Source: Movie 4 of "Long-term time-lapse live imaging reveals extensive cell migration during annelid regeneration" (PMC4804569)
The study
The authors paralyse adults of the small transparent freshwater annelid Pristina leidyi with tetrodotoxin, which blocks sodium channels, mount them in agarose and film them for up to days after amputation to follow regeneration. Gut and blood vessel muscles keep working in paralysed worms. Adults are about 200 µm wide and 2–6 mm long. They usually reproduce asexually by paratomic fission, in which a new head and tail form at a fission zone within the body before the worm divides.

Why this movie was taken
It follows one individual that was already fissioning when it was amputated in front of its fission zone. A non-fissioning worm would typically start regenerating a head at the wound. The worm is in a glass-bottom dish, filmed with an eyepiece camera on a stereomicroscope, one image every 5 min. Single transmitted-light view, no fluorescent marker; anterior should be to the left, as in the paper's figures. No clock or scale bar is visible in the frames checked; start time after amputation and total duration are not stated.

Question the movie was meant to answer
When a fissioning worm is amputated, what happens over time at the wound site and at the fission zone?

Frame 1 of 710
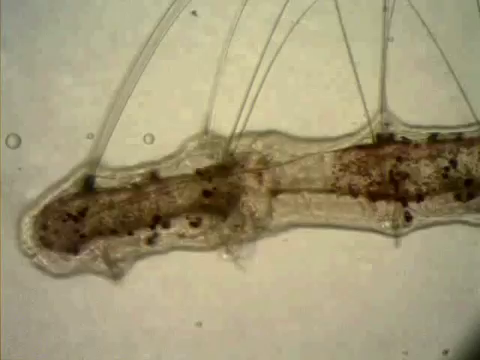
This is the wounded anterior end of a *Pristina leidyi* that was already dividing. The gut, dark with what are probably pigmented chloragogen cells, runs inside a transparent body wall. Long dorsal hair chaetae and short ventral chaetae mark the segments and show which side is dorsal. In paratomic fission, cells proliferate in a band within the body and build a new tail for the front zooid and, just behind it, a new head for the rear zooid, while gut, vessels and nerve cord stay continuous until separation. Head regeneration draws on similar growth at a cut end, so this worm may have two sites competing for cells and nutrients. The experiment asks whether the wound regenerates, fission continues, or one takes priority.

The wound already looks sealed: body wall rounds over the blunt gut end, leaving only a thin clear rim and no obvious blastema. A short stump of the front zooid, carrying pigmented gut, remains ahead of the fission zone. There, the pigmented gut gives way to pale, granular tissue and then to a clear, pigment-poor stretch, probably the new head's foregut region. Fission therefore seems well advanced, although the zooids remain joined. Tetrodotoxin stills the body wall, but gut and vessel muscle should still contract.

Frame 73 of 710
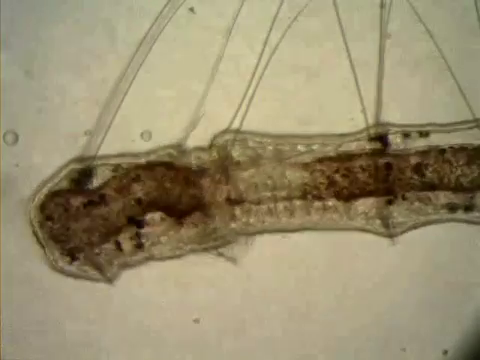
Over about six hours the fission zone keeps developing while the cut end shows no clear blastema. The boundary between the zooids sharpens: the dorsal swelling behind it becomes a distinct shoulder, overhanging a notch where the front stump meets the rear zooid. This is probably the new head's body wall being shaped and set apart, although contraction of the stump could deepen the step.

The stump itself shortens, and its gut buckles into a thicker, darker mass, while the pigment-poor stretch behind the boundary stays roughly as long as before. Gut muscle contraction or loss of turgor may explain this compaction; tissue resorption is possible but not shown. The wound end becomes blunter, yet keeps only a thin clear rim.

Fine ventral striations become clearer in the rear zooid, perhaps organising muscle or nerve tissue, or a change in focus. Dark bodies change position around the gut, so some are probably free coelomic cells carried by fluid rather than fixed chloragogen cells. The zooids remain joined.

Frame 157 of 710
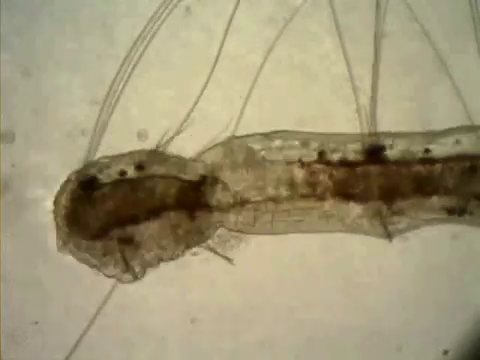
Over about seven hours, the new head of the rear zooid becomes a distinct lobe while the wound still builds no visible blastema. First the dorsal shoulder swells and rounds forward, its ventral margin becomes outlined, and the groove at the fission boundary deepens. Growth and shaping of the head epidermis probably contribute, but the rear zooid also bends and narrows behind the lobe, so muscle contraction or fluid pressure may exaggerate it. Once focus sharpens, about 50 minutes before the end, fine, regularly spaced rods cross the ventral body wall behind the lobe. They are probably new chaetae, which the earlier blur could have hidden.

Meanwhile the stump's gut straightens and lengthens, so its earlier compaction was at least partly reversible, weakening the resorption idea. Then, in the last ten minutes, the stump abruptly shortens, rounds and wrinkles, and the rear zooid straightens to a smooth, tapered front. That speed suggests contraction or fluid loss rather than growth. The stump's dark gut now ends bluntly near the boundary, with a thin dark strand continuing behind it. The zooids remain attached.

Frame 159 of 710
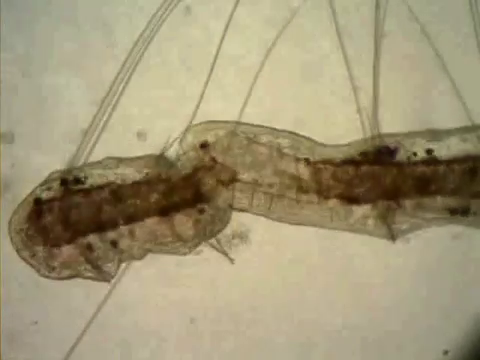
Within about ten minutes the stump re-extends, so its sudden shortening was a reversible contraction, not tissue loss. The gut straightens into a longer, more even tube, the wrinkled body wall smooths, and dark coelomic bodies shift around the gut, as expected if fluid is redistributed while muscle relaxes. The chaetae farther back barely move, which places the action in the stump and new head. Gut muscle, which escapes tetrodotoxin, could drive this; incomplete paralysis of the body wall is also possible.

As the stump extends, the rear zooid's front bends, and its new head again bulges dorsally over a deep notch. The lobe's prominence therefore depends partly on posture and pressure, so a single frame is a poor measure of its growth. The wound keeps only a thin clear rim with no obvious blastema, and the zooids remain joined.

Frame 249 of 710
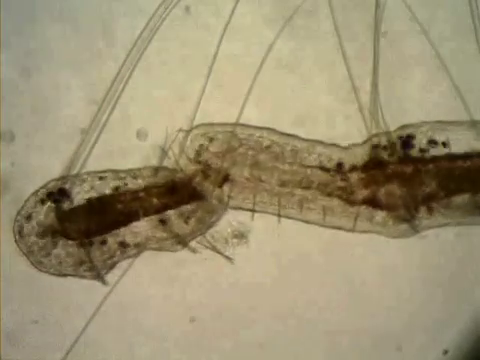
Fission moves ahead: the rear zooid is building the segments of its new head. The fine rods crossing its ventral body wall become evenly spaced and more separated, and some now project slightly outside, as expected of growing ventral chaetae. The striations seen in the first hours were finer and about half as far apart, so they may have been another structure, such as nerve-cord or muscle units. The pigment-poor stretch lengthens as dark gut begins farther back, fitting foregut growth and segment elongation, though gut movement may contribute. The lobe stays rounded, and a paler oval outline appears inside it late on, perhaps brain or pharynx.

About two hours in, the stump and new head briefly pull back together and recover, a weaker repeat of the earlier contraction. Later the stump's gut narrows and withdraws from the wound, gradually at first and then faster in the last hour or so. The front body wall hardly advances, so the clear space there is mostly fluid-filled coelom with scattered dark bodies, not a convincing blastema. Earlier shortening reversed, so contraction remains possible; gut regression is again worth considering. Only a thin, interrupted dark strand visibly links the two guts, and the zooids remain joined.

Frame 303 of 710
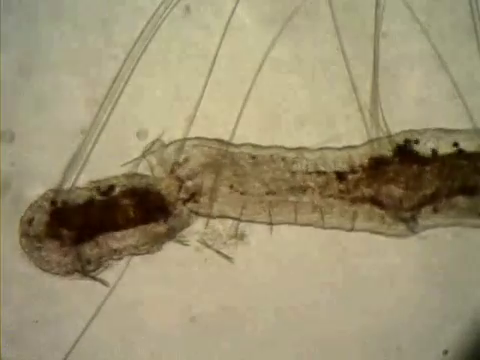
The rear zooid's new front end elongates while the stump ahead of it compacts, so fission still outpaces any response at the wound. Over about four and a half hours the new ventral chaetae shift forward, the front ones most, while the hindmost barely moves. That gradient indicates stretching of the new segments, probably growth combined with straightening, since the dorsal dip behind them flattens. The head lobe pushes forward against the stump.

The stump shortens gradually, then faster toward the end, and its gut becomes shorter and thicker, leaving less fluid space around it. Its front end moves slightly closer to the wound, so the earlier withdrawal was partly reversible and evidence for gut regression weakens. Muscle contraction, fluid loss or pressure from the advancing head could explain this. Pale tissue with scattered pigment now separates the two dark guts, but a continuous unpigmented gut could still link them. The wound shows no clear blastema, and the zooids remain joined.

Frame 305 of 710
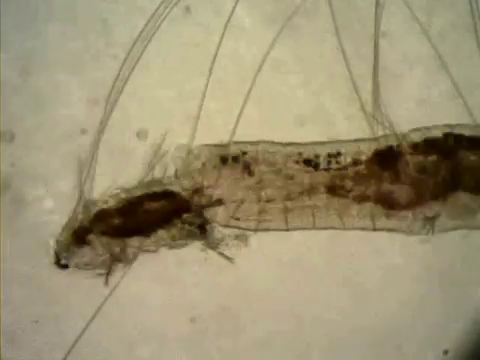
The front stump collapses within about five minutes, while the rear zooid with its new head stays intact. The stump's rounded body wall becomes thin and ragged, the clear space around its gut nearly vanishes, and its chaetae stick out from shrunken tissue. Its front tapers to a point with dark material at the tip, linked by a narrow neck to the remaining gut. The body wall probably ruptured near the old wound, releasing coelomic fluid and drawing gut tissue or contents forward. Earlier contractions left the outline mostly smooth, so this looks more like structural failure, perhaps cell death, though recovery isn't yet excluded.

The rear zooid keeps a smooth, full outline, suggesting its coelom is largely sealed off from the stump. Its new ventral chaetae slide backward together with little change in spacing, so the front mainly retracts, probably through contraction farther back or recoil. Dark coelomic bodies redistribute dorsally as its gut shifts. Tissue still joins the zooids.

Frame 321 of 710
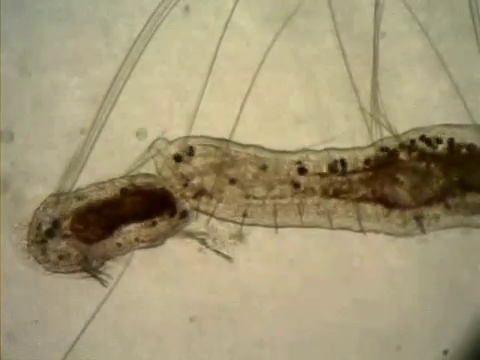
The front stump recovers from its collapse, so lasting structural failure or cell death was probably the wrong reading. Within about fifteen minutes the stump refills to a smooth, rounded outline and its chaetae return to a plump body wall. Its projected area had dropped by about a third and now comes most of the way back, which muscle shortening alone cannot explain because it should conserve volume. Contraction probably squeezed coelomic fluid out through the old wound, which then closed again. A faint granular haze that appears outside the tip, perhaps leaked cells or mucus, fits that, although some fluid may instead have moved into the rear zooid. Over the next hour or so change is slower: the gut draws back slightly from the wound, and dark coelomic bodies collect in the space ahead of it. There is still no convincing blastema.

The rear zooid also re-extends, its ventral chaetae sliding forward together, slightly more at the front. Its new head now shows a small dorsal point overhanging the stump, possibly the developing prostomium and proboscis typical of *Pristina*. The stump's gut ends bluntly at the narrow junction, where the zooids still appear attached.

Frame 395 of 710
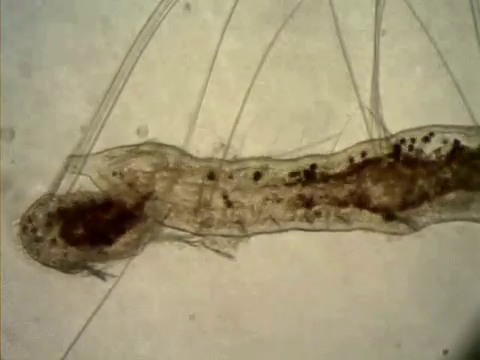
The rear zooid's new head now takes on its adult plan: over about six hours, the small dorsal point lengthens into a tapered prostomium and proboscis reaching over the stump. It advances fastest in the first three hours, then slows without retreating, so growth and unfolding probably add to any extension by fluid pressure. A pale rounded outline behind the proboscis may be brain or pharynx, and faint crosswise and lengthwise lines behind the head suggest segmental vessels or septa.

The stump now hangs from the new head's underside, roughly where the mouth should form. Its gut no longer ends bluntly there, as I described last time, but tapers into a pigmented strand entering the rear zooid, suggesting that the two guts remain connected. The stump shortens as its gut becomes broader and more ragged, consistent with contraction or the start of tissue decline. Its wound end stays rounded and granular, without a convincing blastema.

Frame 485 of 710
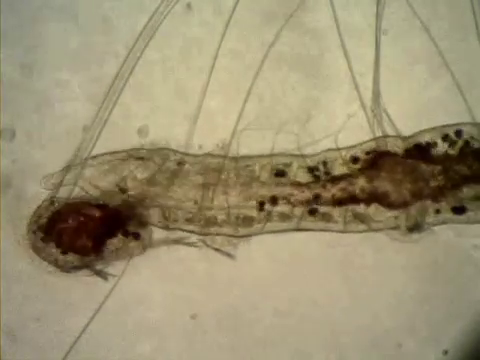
The rear zooid is finishing its new head and front segments. Over about seven and a half hours the proboscis becomes a longer, blunt finger reaching over the stump, while the dip behind the head flattens. Fine, regularly spaced bristles now stand out from the dorsal wall, some bent at their tips. They are probably new hair chaetae secreted by epidermal sacs and deflected by the agarose. Repeated ventral patches also sharpen, probably chaetal sacs or nerve-cord ganglia.

Most dark coelomic bodies now lie farther back, leaving a clearer pale tube through the new segments, as expected of a developing foregut. Behind it, the broad gut swelling is probably the stomach.

The stump becomes shorter and rounder. Its gut compacts for several hours, leaving loose dark bodies on both sides, then widens again, so contraction explains this better than steady tissue decline. Pigmented tissue still reaches the head's underside, the zooids remain joined, and the wound shows no clear blastema.

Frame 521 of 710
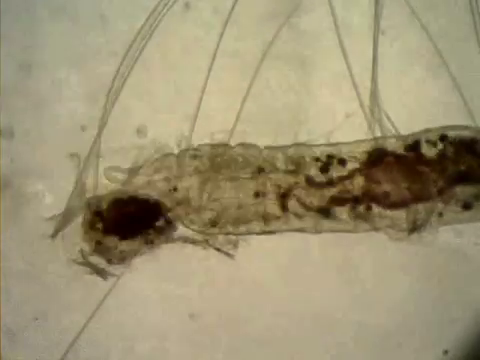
The rear zooid's new front end contracts strongly, pulling the attached stump backward within about ten minutes. Its new head and front segments shorten and widen by roughly a quarter, the dorsal wall wrinkles, and the proboscis draws back into a short finger. Behind the foregut, the slender pigmented tract buckles into loops, while the stomach region and rear hair chaetae barely move. This local shortening without obvious volume loss fits longitudinal body-wall muscle, so the new segments are probably already muscular and paralysis incomplete. Gut muscle alone explains it less well.

The stump's old chaetal bundles stay behind, probably held by agarose, with their bases now largely outside its shrunken body. The pull seems to have torn them from their sacs, though thin tissue might still link them.

Over the preceding two and a half hours, the stump's gut compacted and then spread again as coelomic bodies shifted around it, repeating its earlier reversible cycles. The contraction may strain the fission junction, but the zooids remain joined and the wound shows no clear blastema.

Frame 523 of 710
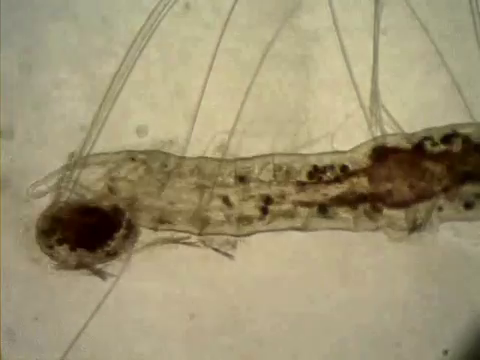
The rear zooid relaxes and re-extends within about ten minutes, so the contraction left no visible lasting damage to its new head or front segments. The dorsal wall smooths, the proboscis stretches forward again, and the looped gut tract straightens into long strands while the stomach region barely moves. Longitudinal muscle has probably relaxed as coelomic pressure, perhaps helped by circular muscle, lengthens the body. Dark bodies spread through the new segments, and repeated crosswise bands reappear, probably septa or segmental vessels.

The head carries the stump forward with it, so the fission junction has held. The stump rounds up again around a broader gut, with dark coelomic bodies displaced toward its edge. Its old chaetal bundles now meet or overlap the body again, so my suggestion that they were torn from their sacs is doubtful; stretched tissue may have kept them attached, although simple overlap is possible. The wound still shows no clear blastema.

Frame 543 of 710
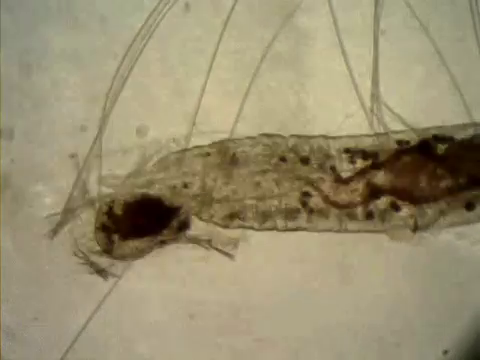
The rear zooid now contracts repeatedly, so the earlier strong pull was not a single event. It makes a slight, brief retraction about 20 minutes in and then stays extended for most of an hour. It next shortens and recovers, each within about ten minutes, and after 20 minutes or so contracts even more deeply in the last ten minutes. In both stronger pulls the new segments widen, the dorsal wall wrinkles, and the gut tract buckles ahead of a nearly stationary stomach. This again suggests longitudinal muscle at work despite tetrodotoxin. In the last pull the proboscis retracts enough that its outline is hard to follow.

Between pulls the stump lengthens forward and its gut narrows while dark bodies disperse through the fluid ahead of it. The stronger contractions then drag the stump back with the head, so their junction still holds. Repeated pulling may weaken it and help separation, but that is a guess.

The stump's old chaetae again stay in the agarose with their bases mostly outside the body. Their apparent reattachment was therefore probably overlap, and several may be torn free. The wound shows no convincing blastema.

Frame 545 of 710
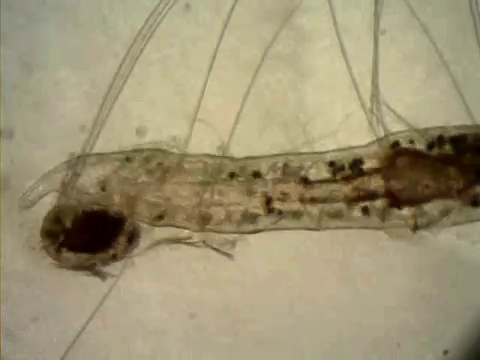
The rear zooid relaxes and re-extends, with most of the movement completed within about five minutes, so even this deeper contraction leaves no obvious damage to its new head or front segments. The body becomes longer and slimmer, the dorsal wall smooths, and the looped gut tract straightens into nearly parallel pigmented strands ahead of the stomach, which moves much less. Longitudinal muscle has probably let go while coelomic pressure, perhaps with circular muscle, restores length. The proboscis reappears as an intact, curved finger reaching past the stump, so its disappearance was retraction rather than loss.

The head again carries the stump forward, showing that they remain joined. Their contact now looks confined to the head's underside, and the stump's rear end is more rounded, with no clear pigmented gut link to the rear zooid. The junction may be narrowing, but overlap and posture could hide a connection. The wound end shows no convincing blastema.

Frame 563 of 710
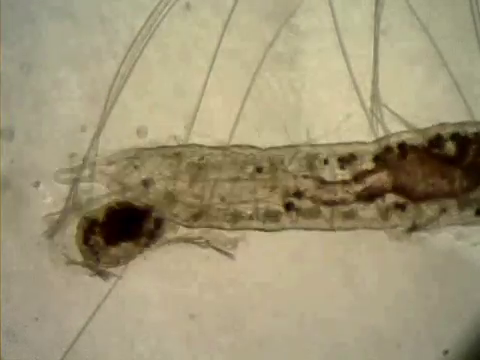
The rear zooid keeps pulling and relaxing its new front end, but each pull is milder than the last deep contraction. It first stays extended, then retracts slightly about half an hour in, and re-extends within 15 minutes. It holds that length for about another half hour, then shortens again in the last 15 minutes. The stomach barely moves while the gut tract ahead of it kinks and the proboscis draws back. This again suggests longitudinal muscle in the new segments, working against coelomic pressure.

Each pull carries the stump backward, so the zooids remain joined, with visible contact confined to the head's underside. In the last pull the stump tilts, becomes smaller and more compact, and leaves its old dorsal hair bundle ahead of it with the bases exposed. That strengthens the case that these chaetae have torn free, and agarose probably holds them. The faint space left ahead of the stump may be mucus or an empty mould in the gel. The wound still shows no convincing blastema.

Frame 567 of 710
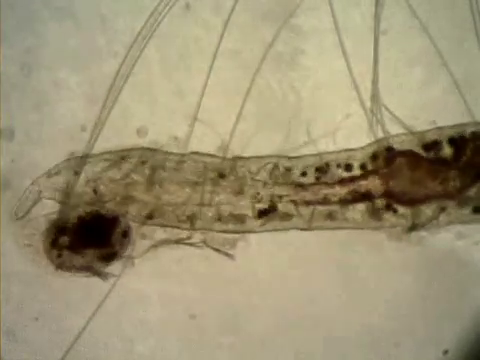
The rear zooid relaxes and re-extends, mostly within the first five minutes and then slowly over the next fifteen, so its new front end completes another pull-and-release cycle without visible damage. The gut tract straightens ahead of a stomach that moves much less, and dark coelomic bodies spread into a row along the dorsal side. This fits longitudinal muscle letting go while coelomic fluid shifts forward. The proboscis unfolds and curves ventrally over the stump. That could be active bending, or simply its shape as it presses into the agarose.

The stump moves forward with the head and becomes rounder, so contact persists along the head's underside, while its rear end looks rounded and free. Its crisp rim turns hazy and its clear margin darkens, with faint granular material ahead of it. Leaking or dying cells could explain this, but so could a tilt out of focus. The old hair bundle stays put while the body slides back over its base, again favouring overlap rather than reattachment. The wound shows no convincing blastema.

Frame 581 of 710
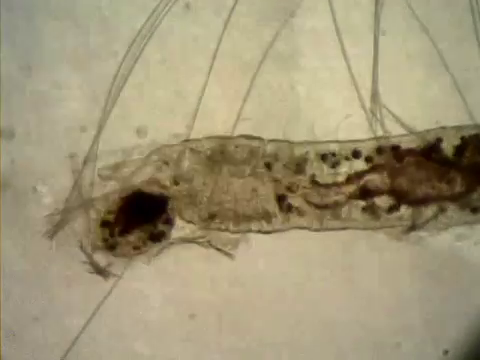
The rear zooid runs another pull-and-release cycle, then pulls again. Its new head and front segments retract within ten minutes, re-extend over the next fifteen, stay extended for about half an hour, then shorten sharply in the last ten minutes. The pale foregut region becomes short and broad and the pigmented tract buckles, while the stomach shifts little, as expected if longitudinal muscle in the new segments is acting. In the first pull the proboscis appears as a small ring, probably curled or seen end-on; it later uncurls intact.

The stump follows every stroke, so some attachment to the head's underside persists, although a clear gap separates its rounded rear from the ventral body wall. Its rim sharpens with each retraction and blurs with extension, so the haze I noted last time was probably a focus or overlap effect rather than dying cells. Its old chaetae again stay in the agarose with their bases exposed. Loose coelomic bodies surround the compact gut, and the wound shows no convincing blastema.

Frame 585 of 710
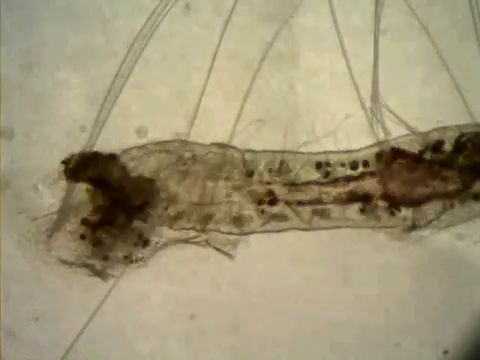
The front stump bursts within about five minutes, and its gut spills out past the body wall. For the first ten minutes the rear zooid simply re-extends, pushing its new head against a stump that is still rounded. The stump's rim then breaks down, and its compact gut spreads into a ragged dark mass that reaches dorsally across the front of the new head, with granular material around it. Repeated pulling may have weakened the wall or fission junction until pressure from the head or the stump's own contraction split it; cell death could also have contributed. The stump recovered from its earlier collapse, but here gut tissue lies outside the former outline, and five minutes later nothing has drawn back.

The rear zooid keeps a smooth outline, its gut tract straightens, and its new dorsal chaetae and ventral patches stay in place, so its coelom is probably sealed from the stump. The proboscis is hidden or retracted. Debris still touches the head, so separation is unproven, and head regeneration from this wound now looks unlikely.

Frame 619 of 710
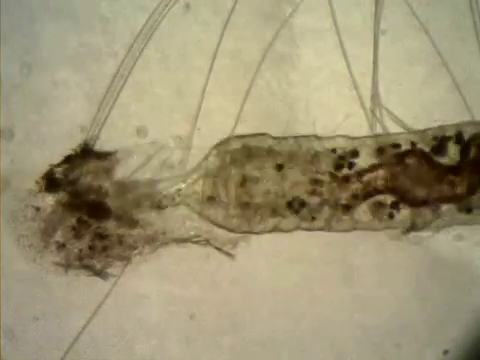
The front stump does not recover from its rupture: over nearly three hours its wall stays broken down, its gut breaks into fragments, and dark coelomic bodies lie loose in granular debris. This is probably tissue death and lysis, and head regeneration at this wound now seems ruled out.

For more than two and a half hours the rear zooid stays extended, its new head advancing slightly into the debris. In the last ten minutes its front segments shorten and widen and the gut tract buckles, much as in earlier longitudinal muscle contractions. This time the remains stay behind, probably held by agarose and mucus, so the head is no longer firmly coupled to the stump. Most of the brown mass that seemed to lie within the head also stays behind, so it was mainly overlapping debris.

The head tapers to a narrow strand reaching the remains, perhaps stretched fission tissue or a trapped proboscis. Complete separation is therefore unproven, but the smooth, full trunk suggests its coelom remains sealed.

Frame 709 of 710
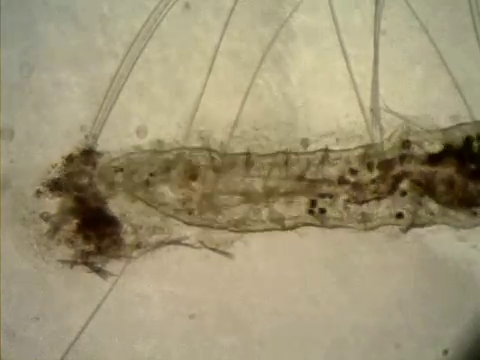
The rear zooid survives the stump's breakdown with its new head intact, and keeps pulling independently of the remains. Over about seven and a half hours it re-extends into the debris and draws back at least six more times. Two pulls come within the first 50 minutes, the second the deepest of all, opening a wide gap between the head and the remains. Two more follow around three hours, one partial pull comes near the middle of the interval, and another deep one in the last hour. The dead tissue stays behind each time, so any remaining link is weak and the zooids are functionally separate. In one pull the proboscis curves freely with its tip short of the debris, so the strand I noted last time was probably the proboscis or drawn-out head front. A second thin line still crosses the gap in several pulls; it may be mucus, an old chaeta or a last tissue bridge.

The stump's gut remnants clump into a dense mass after about three hours, as the head pulls out and pushes back against them, perhaps packing lysed tissue and mucus. Nothing there resembles a blastema.

Evenly spaced dorsal chaetal sacs stand out, and a brownish patch in the head may be pharynx or a vessel. In this individual, fission built a head while the wound never visibly did; competition for cells or nutrients remains a guess.

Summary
In paratomic fission, *Pristina* builds new body ends inside the parent before the zooids part. Here the rear zooid completed much of a new head while the amputated front stump never visibly regenerated. Times run from the start of filming.

By 13 h, the head lobe was distinct and the first new ventral chaetae were visible. By 25 h six sets of new chaetae could be counted, the same number as the head segments *Pristina* forms by fission [PMC5051023, PMC10379933], and their spacing widened from front to back as the new segments lengthened. Between 27 and 33 h, the prostomium and proboscis grew out over the stump. Probable dorsal hair chaetae were visible between about 33 and 40 h, and the gut behind the new segments swelled into a probable stomach.

The stump shortened and re-extended several times, and between 25 and 27 h it lost about a third of its projected area and refilled. Beneath these cycles it also shrank for good: from about 16 h its pigmented gut shortened to less than half its original length. From about 43 h, the new front end pulled back and relaxed repeatedly, probably through longitudinal muscle and coelomic pressure, dragging the stump with it. The stump burst near 48.7 h and broke down. The rear zooid stayed intact and made at least seven more pulls, leaving the remains behind, until about 59 h, although a thin remaining bridge cannot be excluded.

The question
In this worm, the fission zone kept developing while the wound stayed rounded over, with no convincing blastema, until the stump died. Frames 1, 157, 249, 303, 395 and 485 show head building beside an inactive wound. Frames 585, 619, 629 and 709 show rupture, breakdown and near or complete separation.

The movie answers what happened at both sites clearly for this individual, but the general question only partly. A head-amputated worm in Movie 1 of the same study, also in tetrodotoxin, shows a growing pigment-free cap by about 44 h after amputation and a snout by about 89 h. The stump here lived for nearly 49 h of filming without such a cap, so the drug alone is unlikely to explain its failure. These are single animals filmed over different spans, and transmitted light could miss early cell proliferation. The movie cannot show whether fission suppressed regeneration, used up shared resources, or simply left a stump too short or damaged to regenerate. Nor did the stump clearly build the new tail that fission should give the front zooid.

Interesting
1. The new front end contracts despite tetrodotoxin (frames 521–699). The regenerating head in Movie 1 pulls back and re-extends in the same way from about 103 h after amputation, so this is not special to fission. New muscle may use calcium-based excitation or resistant sodium channels, or the toxin may have worn off. I am confident of the contractions, not their cause. Renewing tetrodotoxin, blocking calcium channels and imaging calcium would separate these.

2. The rear zooid keeps its shape when the stump collapses or bursts (frames 305, 585, 619). A septum or muscular closure may seal its coelom before separation. Confidence is moderate for the burst and lower for the earlier collapse, when dark coelomic bodies suddenly appeared in the new head segments and the stump later refilled. Dye injected into either zooid at different fission stages, with sections of the junction, would test this.

3. The old gut is reshaped behind a pale new foregut (frames 1, 303, 485). The pale stretch lengthens, the broad pigmented gut begins farther back, narrowing later to a slender tract, and a rounded swelling forms behind it. In *Pristina*, gut of the original segments behind the new head is remodelled into a stomach [PMC10379933], which fits the swelling. Whether pigment cells are displaced, lose pigment or detach is uncertain, and gut movement contributes. Photoconverting single cells and combining EdU with gut-region markers would show how much is old tissue and how much inserted foregut.

